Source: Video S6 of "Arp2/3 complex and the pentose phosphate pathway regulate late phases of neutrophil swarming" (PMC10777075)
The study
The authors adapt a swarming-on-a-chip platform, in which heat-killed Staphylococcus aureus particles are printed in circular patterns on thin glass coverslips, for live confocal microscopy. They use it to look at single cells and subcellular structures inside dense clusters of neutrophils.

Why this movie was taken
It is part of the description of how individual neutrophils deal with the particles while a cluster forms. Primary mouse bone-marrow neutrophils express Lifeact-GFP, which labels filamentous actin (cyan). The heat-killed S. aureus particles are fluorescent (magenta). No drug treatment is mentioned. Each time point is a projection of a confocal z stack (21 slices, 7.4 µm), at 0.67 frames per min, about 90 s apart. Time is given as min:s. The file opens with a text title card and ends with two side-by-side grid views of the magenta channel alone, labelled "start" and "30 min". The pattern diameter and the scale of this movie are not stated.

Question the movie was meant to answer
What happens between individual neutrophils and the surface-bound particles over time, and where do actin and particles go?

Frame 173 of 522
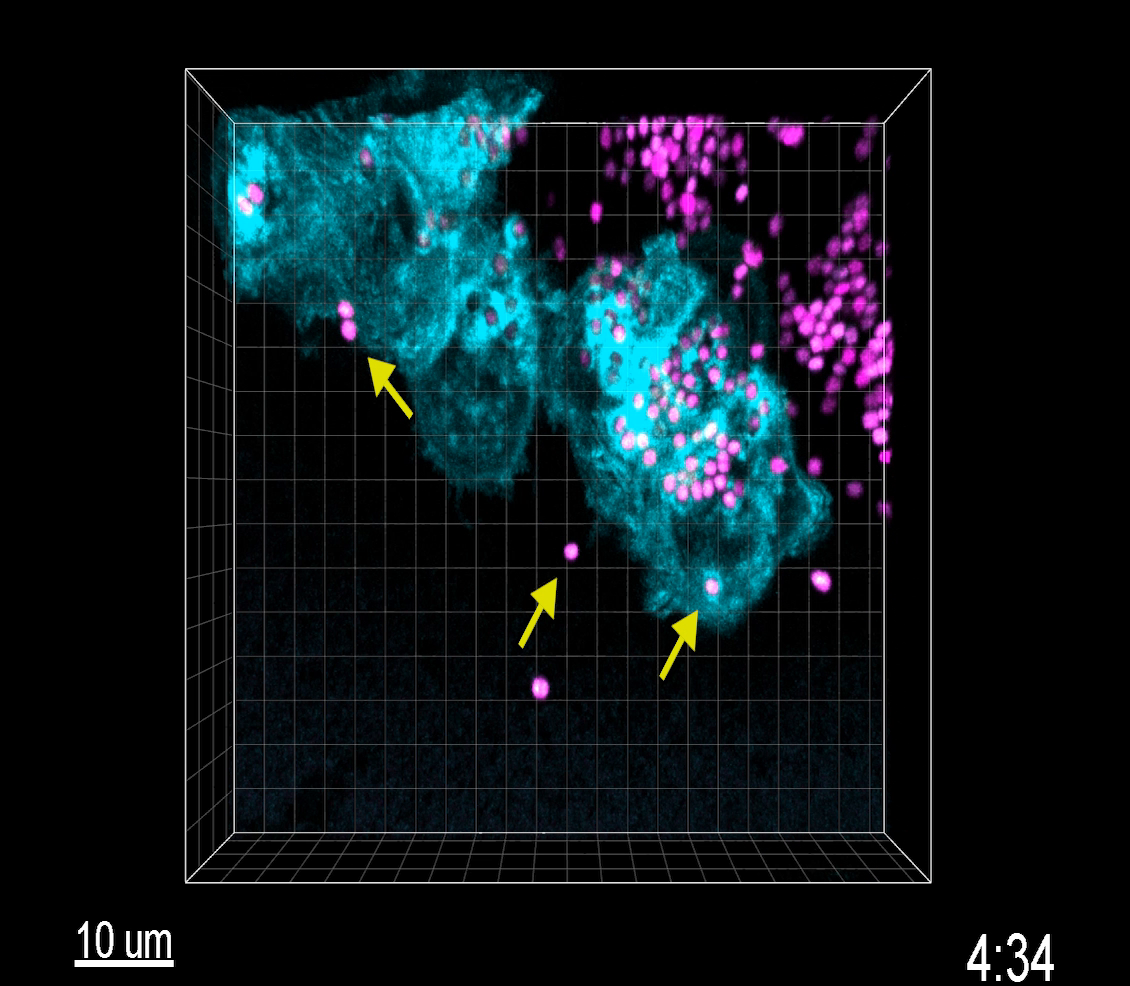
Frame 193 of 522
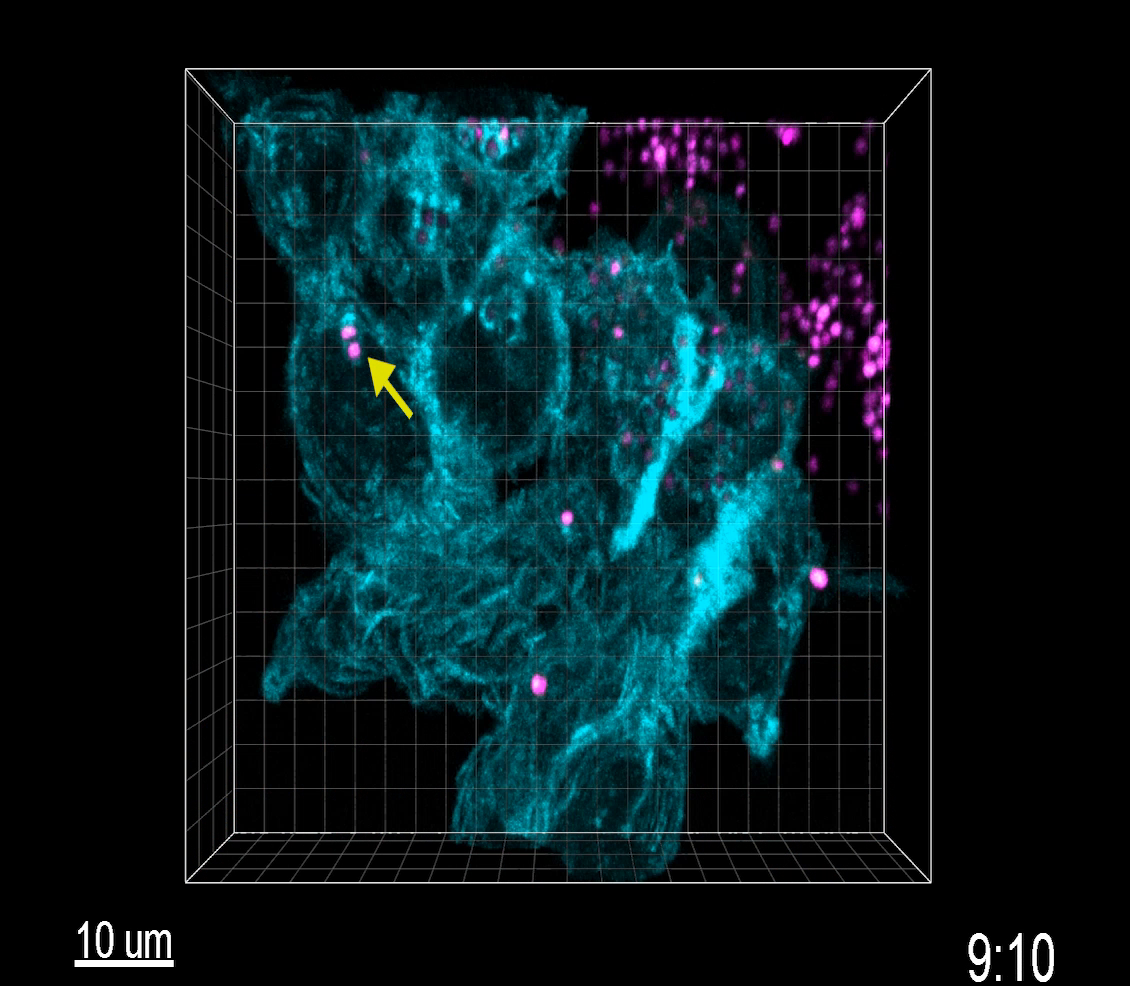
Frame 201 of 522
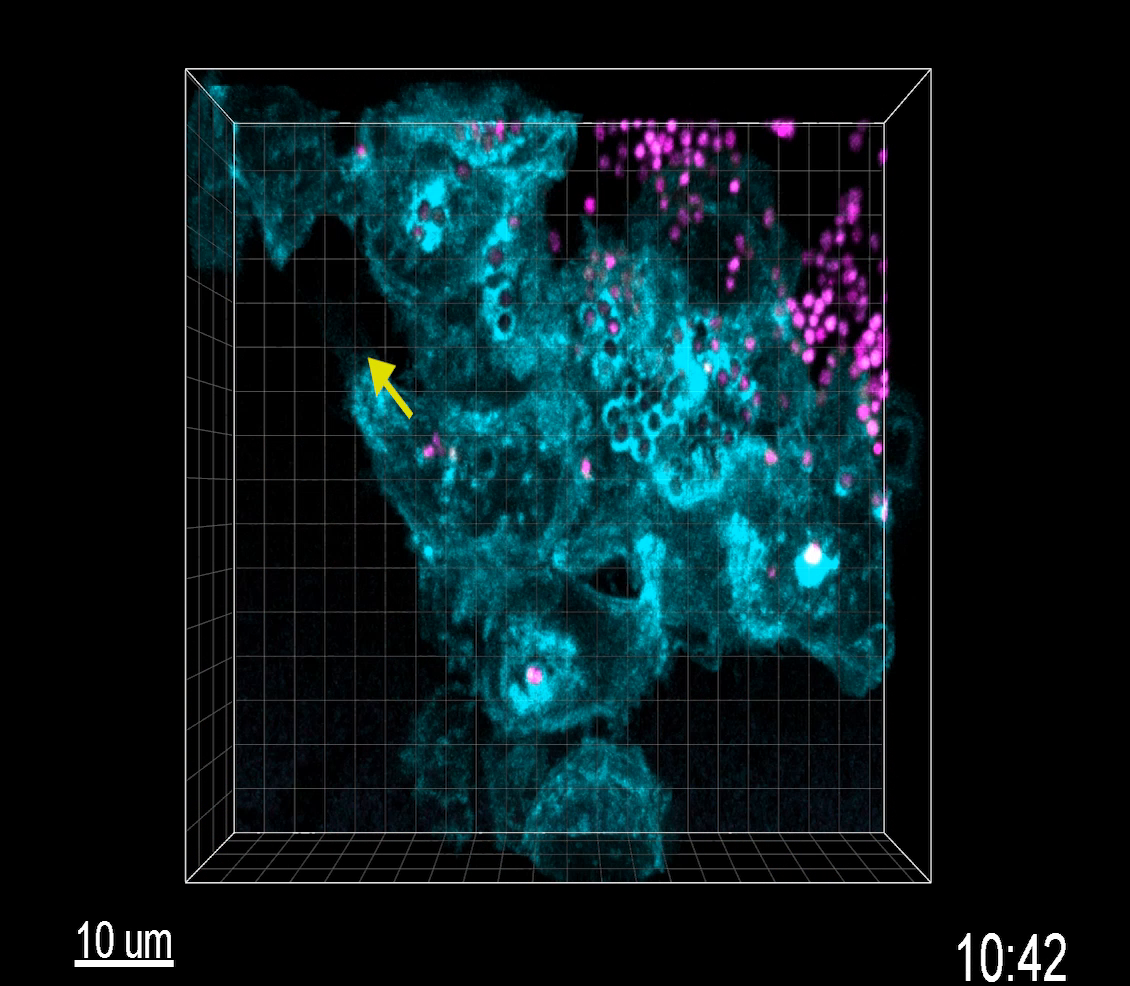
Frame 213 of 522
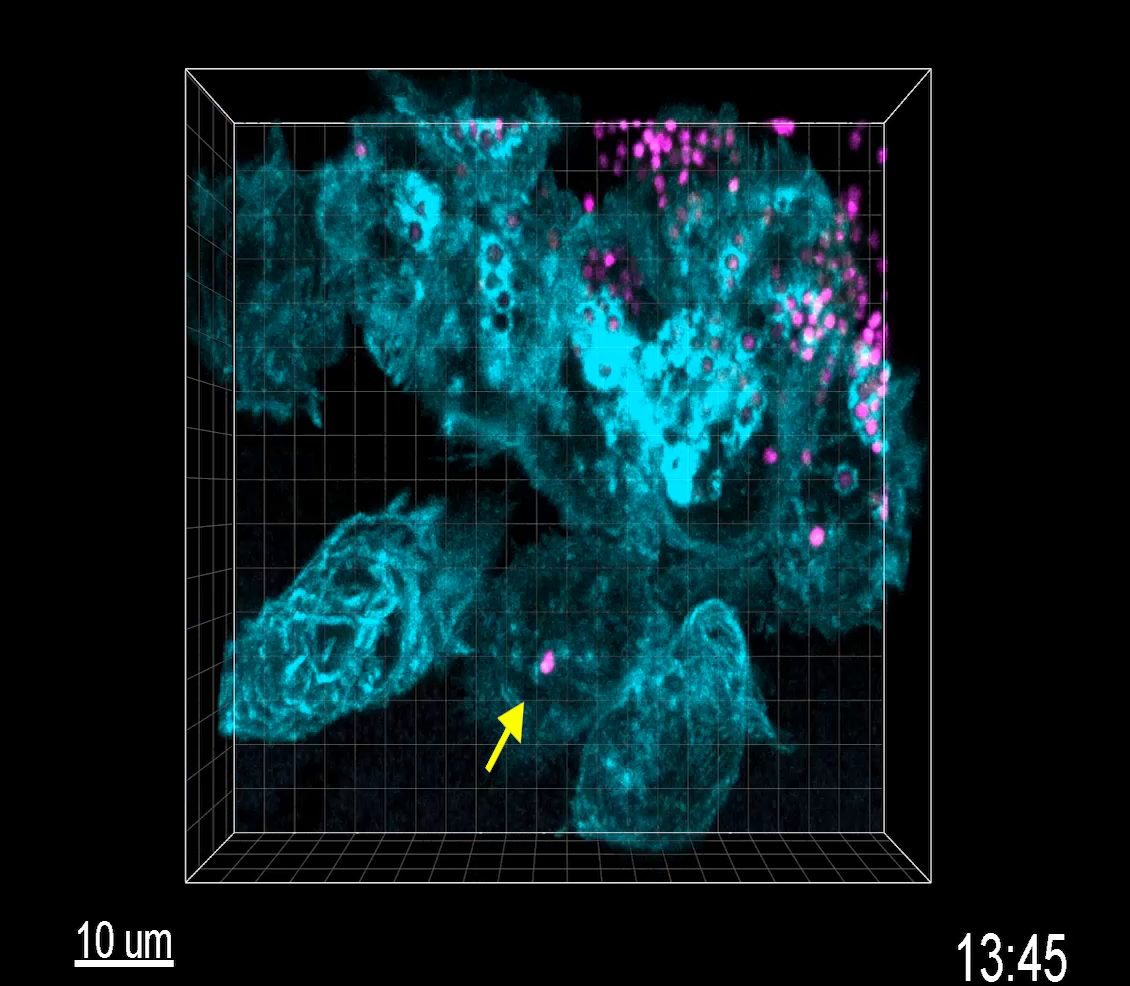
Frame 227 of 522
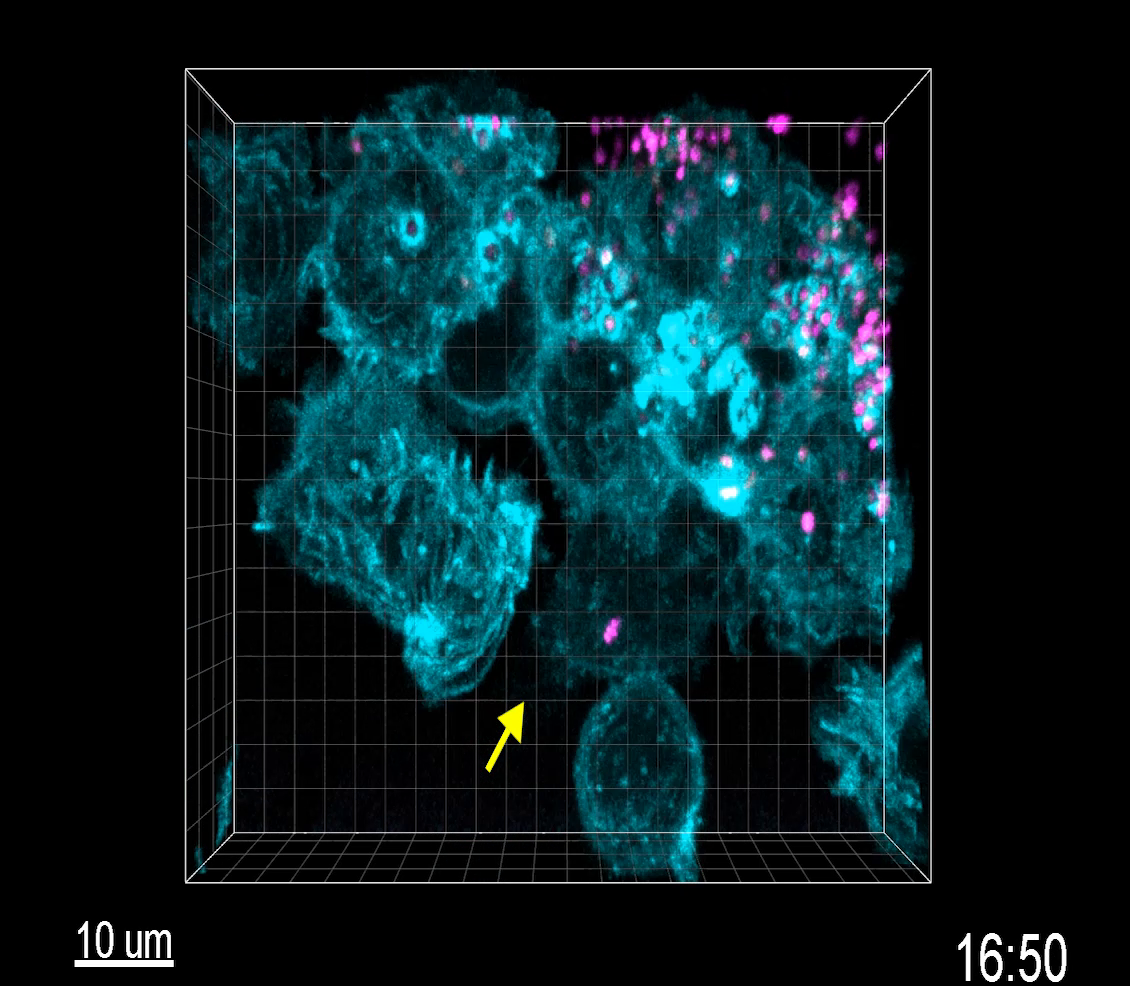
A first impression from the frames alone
Crowded bacteria lose signal in place inside an actin honeycomb that remains. Seen: Lifeact covers the group at 4:34 and edges its particles. The particles then dim with little displacement. By 10:42 a honeycomb of rings has dim or dark centres at about the former bacterial positions, and at 13:45 the actin is thicker still. Uncovered bacteria stay bright. Known: actin normally leaves a phagosome as it seals, and neutrophil oxidants can bleach some fluorophores. Inference: the targets may be chemically altered or quenched while still held in tight, perhaps unsealed, surface compartments. Part of the apparent 'removal' would then be loss of label rather than transport. Extraction of bacteria in under 90 s, leaving a persistent actin mould, is the main alternative.

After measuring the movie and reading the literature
Bacteria fade in place under one spreading neutrophil
In one packed group of 45 dye-labelled dead bacteria, 35 lost at least two thirds of their glow within about six minutes after a neutrophil spread over them, with faint remnants still at many of the old positions, so some of the apparent removal may be fading; why they faded was not tested.

The tests that would settle this cannot be run on these files: there is no second label for the bacterial bodies, no z slices of this movie, no marker of phagosome closure, and no oxidase-inhibited arm with particles followed over time (Fig. 7 shows particles only at 0 min). What follows is one group of bacteria in one movie.

A neutrophil normally wraps each bacterium in actin, closes the cup, sheds the actin and carries the phagosome inwards. In Video S6 a neutrophil spreads over a packed group and the bacteria dim. At 10:42, 35 of 45 are below about a third of their 4:34 signal, against 2 of 70 in three neighbouring groups. The loss is graded. Among the 35, 20 still show a faint remnant at the old position, more than the 15 that chance can give; by the next time point this is lost. The cell area gains no matching bright signal. A focus-loss frame dims the neighbours more than this group, so simple focus loss does not explain it.

Several results go against the strong version. A dark-centred ring is found at 15 of 35 old positions, no better than chance for such a dense lattice, although the pooled signal does show a dip at two time points. An adjacent group covered early by actin hardly fades: 0 of 13 below a third at 10:42. A carried clump stays at display saturation to the end, and the ingested particle in Fig. 5D stays bright. In S1, 17 of 27 covered particles dim, but uncovered ones drop as well and some signal lies nearby, so it is not a clean repeat; S3 is confounded. Fig. S4 shows persisting rings after particle colour has gone, yet its ROS signal lies largely outside the rings.

The best reading is loss of fluorescence in place for part of this group, before later movement. The cause is untested. Oxidation fits the cell type and the dye, and oxidase activity inside unsealed, actin-cuffed phagosomes is already published for macrophages on Candida, as is rapid oxidation of ingested bacteria by neutrophil-like cells. The paper's own ROS images do not favour it here.

The paper shows these events in pictures but, in the passages found, describes cups, counts and removal, not fading. What is left as new is narrow: a possible warning that a falling spot count can include fading. A stable second dye or a cell-wall stain on the ring centres would decide it.

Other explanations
1. Extraction or transport leaving an actin mould (about 20%). For: 15 of 35 show no residue above threshold at 10:42, registration is lost by 210, ring matching per particle does not beat the null, and other particles in S6 are ripped off and carried. Against: graded dimming, residue in place at 197 and 204, no accumulation in the cell.
2. Small axial movement or lifting out of the 7.4 µm stack (about 15%). For: no z slices; spot width cannot exclude it. Against: neighbours stay bright and rings remain in view; focus loss dims the controls more.
3. Laser bleaching (about 3%). Against: only 2 of 70 control particles fall below 0.35 at 10:42. In S3 and S1 uncovered particles do fade.
4. Occlusion by bright actin in the display (about 2%). Against: many centres are dark in both channels, and white pixels occur.

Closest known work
Nearest opened: PMC5897098. Macrophages that cannot finish engulfing Candida hyphae form unsealed phagosomes held by an F-actin cuff lasting at least 90 min, and NADPH oxidase acts inside. Same: lasting actin around a held target, chemical attack before sealing. Differs: macrophage, fungus, no loss of target label.
PMC5839695 (opened): neutrophil-like cells oxidise roGFP2 in ingested E. coli within seconds; it mentions earlier GFP bleaching in phagocytosed bacteria and cites Schwartz 2009 on neutrophil bleaching of GFP-expressing staphylococci (not opened). Same: a neutrophil changes the label of its target. Differs: fluorescent protein, suspension uptake.
PMC13649258 (abstract only): DNase activity in unsealed macrophage cups.
PMC10777075: source paper (opened).
Left as new: only the setting, i.e. dye-labelled bacteria on a surface dimming largely in place under one neutrophil, in one group of one movie.

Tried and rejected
My earlier claim that dark ring centres match the former bacteria: a per-particle test gives 15 of 35, within the null, so it is narrowed. My earlier count of S1 as a repeat: withdrawn after counting. Spot width as a test of axial motion: uninformative. Frame 284: compression-damaged. Coverage as a universal trigger: early-covered particles fall to a median 0.18 after three time points, later-covered ones only to about 0.8. Oxidase inhibition from Fig. 7: not usable, particles shown only at 0 min. Searches for cyanine-dye loss in neutrophil phagosomes: no direct match.

